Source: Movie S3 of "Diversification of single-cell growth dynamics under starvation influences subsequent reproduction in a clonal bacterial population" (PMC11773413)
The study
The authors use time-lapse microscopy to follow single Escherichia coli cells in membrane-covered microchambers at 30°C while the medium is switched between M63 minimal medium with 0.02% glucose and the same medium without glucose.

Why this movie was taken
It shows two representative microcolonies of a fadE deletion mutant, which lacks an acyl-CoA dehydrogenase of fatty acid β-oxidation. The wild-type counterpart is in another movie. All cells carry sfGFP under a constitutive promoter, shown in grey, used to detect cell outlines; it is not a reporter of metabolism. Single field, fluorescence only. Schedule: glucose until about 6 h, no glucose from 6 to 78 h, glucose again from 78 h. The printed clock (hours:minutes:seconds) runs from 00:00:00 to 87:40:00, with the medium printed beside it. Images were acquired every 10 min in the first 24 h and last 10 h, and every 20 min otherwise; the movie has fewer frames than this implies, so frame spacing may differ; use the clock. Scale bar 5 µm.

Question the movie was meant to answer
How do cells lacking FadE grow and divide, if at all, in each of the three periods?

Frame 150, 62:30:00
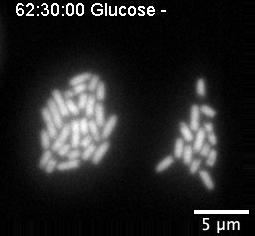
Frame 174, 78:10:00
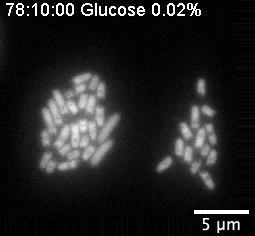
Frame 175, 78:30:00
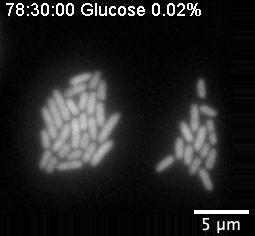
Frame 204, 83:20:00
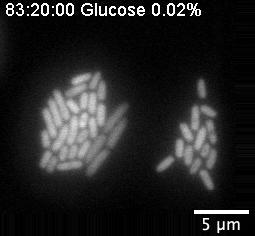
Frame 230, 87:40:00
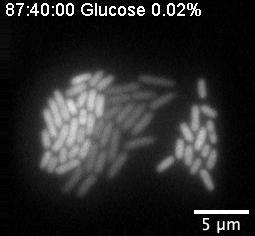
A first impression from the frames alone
One sister pair keeps growing through late starvation and is the only source of regrowth. Seen: a rod at the edge divides at about 47-48 h. Its two daughters lengthen to about 3 µm by 78 h while most other cells shrink, and after refeeding only they proliferate, giving about 17-18 cells. The status exists before glucose returns, so late growth predicts recovery here. That both sisters share it suggests a state inherited from the mother. Inference: this could be retained ribosomes or energy, use of a non-fatty-acid nutrient leaked by neighbours, or a mutation like those selected in prolonged starvation. Other exposed cells fail, so edge position alone does not explain it. It is one lineage, so this is an association only.

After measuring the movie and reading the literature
Late-growing sister bacteria alone restart after starvation
In one movie of E. coli lacking a fat-burning enzyme, 2 of about 40 starved cells restarted growth when sugar returned; they were sisters from a lineage that had already been growing slowly for two days, as the paper reports statistically for normal cells, and the shrinking of the other cells largely reversed within about 20 minutes.

Several things could not be tested: the genotype of the regrowing cells, what they grew on, whether sisters agree because of ancestry or shared position, and whether this repeats in another fadE colony. What follows is one lineage.

The observation holds. In this movie 2 of about 40 starter cells regrew, and they were sisters. Their mother, on the edge of the larger colony, stayed near 1.5 µm² until 25 h without growth, then reached 2.35 µm² at 48 h and divided. The daughters lengthened from 2.2 µm to 3.35 and 3.22 µm by 77.5 h, at 3.3e-4 and 2.5e-4 per min by area. None of 22 well-separated other cells exceeded 0.2e-4; a few packed cells read up to 1.05e-4 with unreliable outlines, and none regrew. Both sisters divided about 4-5.5 h after glucose returned. The smaller colony did not regrow.

Two corrections to the first reading follow. The unusual growth is continuous from about 25-30 h, rather than arising after the late division. And the other cells' shrinkage is mostly reversible: 22 of 22 clean cells regained area within about one frame of fresh medium (median 10%), whereas wild-type total area showed no such jump. Flow was stopped during starvation, so an osmotic or turgor change is a reasonable inference, not a measurement. I do not claim that resisting shrinkage predicts regrowth, because some non-regrowers also showed no rebound.

The paper already states the general rule in wild type. Hyper-regrowers grow little on Day 1 and more on Day 3, and regrowth follows genealogy rather than position. It reports that only 4 of 626 fadE starters regrew, without showing their histories. These sisters may be two of the four, but I cannot verify that. The match is imperfect: my rates for them exceed the plotted fadE range on Days 2 and 3, and the Day-2 rate exceeds that of wild-type hyper-regrowers, which may reflect a difference in method. A wild-type check in Movie S1 supports the link between late growth and regrowth only weakly.

Leaked nutrients remain possible, though other edge cells failed and the lineage began growing before the colony stalled. Mutation remains possible. The nearest other opened paper, PMC8858994, links regrowth to cell size and damage. What is left as new is small: a mutant example of a published rule, and a caution that part of the fadE area loss is reversible. The authors' 18 fadE colonies could show whether the remaining regrowers behave alike.

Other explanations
(1) Local nutrients or recycling, 30% as a contributor. For: flow was stopped 6 h after glucose removal; sisters share an outer-edge position. Against: other edge cells and all of the smaller colony fail; the lineage's growth starts at about 25-30 h, before total colony area plateaus near 40 h; the paper finds no spatial or lysis effect in wild type. Untested here. (2) Mutation, about 10%: no sequencing; rarity (4 of 626) is compatible, timing in a few dozen cells makes it unlikely. (3) Wild-type contaminant, below 3%: the mother belongs to the colony from its founder by eye; genotype not checked. (4) Focus, bleaching or segmentation artefact for the sisters, below 3%: neighbours in the same frames do not lengthen, and the sisters then divide. (5) Shrinkage of others as lost biomass: not supported as the main account, since 22 of 22 well-separated cells regained area at refeeding (range 1.01-1.27). Osmotic or turgor change is inferred (about 65%); osmolarity, turgor and viability were not measured.

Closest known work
Nearest: PMC11773413 (opened, source). Same: late feeble growth goes with regrowth, and regrowth follows genealogy, in wild type. Left as new: the history and sisterhood of 2 regrowing fadE cells, and the quick reversal of apparent shrinkage. PMC8858994 (opened, passages): stationary-phase E. coli regrow heterogeneously, larger cells more often; differs in pads after batch culture and no fadE. PMC4383377 (not opened, listing): density-dependent starvation survival, a lead only. A study of plasmolysis in starving bacteria is recalled from memory and was not found by one search, so the shrinkage is not claimed as new biology.

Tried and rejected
Two segmentations failed; a locally normalised one was used. Label propagation mis-joins packed left-side cells, so clean statistics use 22 hand-chosen cells. Rejected: label 37 as a grower; shrinkage as mainly biomass loss; shrinkage resistance as a regrowth marker (overlap and counterexamples); the claim that the lineage grew only after others stalled (it started earlier). In S1, late growth versus rebound was not significant (rho 0.13, p 0.23), and the late growth versus dilution link is weak, with dilution mostly within 0.92-1.02. Chance of any sister pair among 4 random regrowers in 626 is about 1% (6/625, own arithmetic), but movie selection is likely and membership of this colony in the 626 was not verified. Searches in checks gave no fadE-specific match.

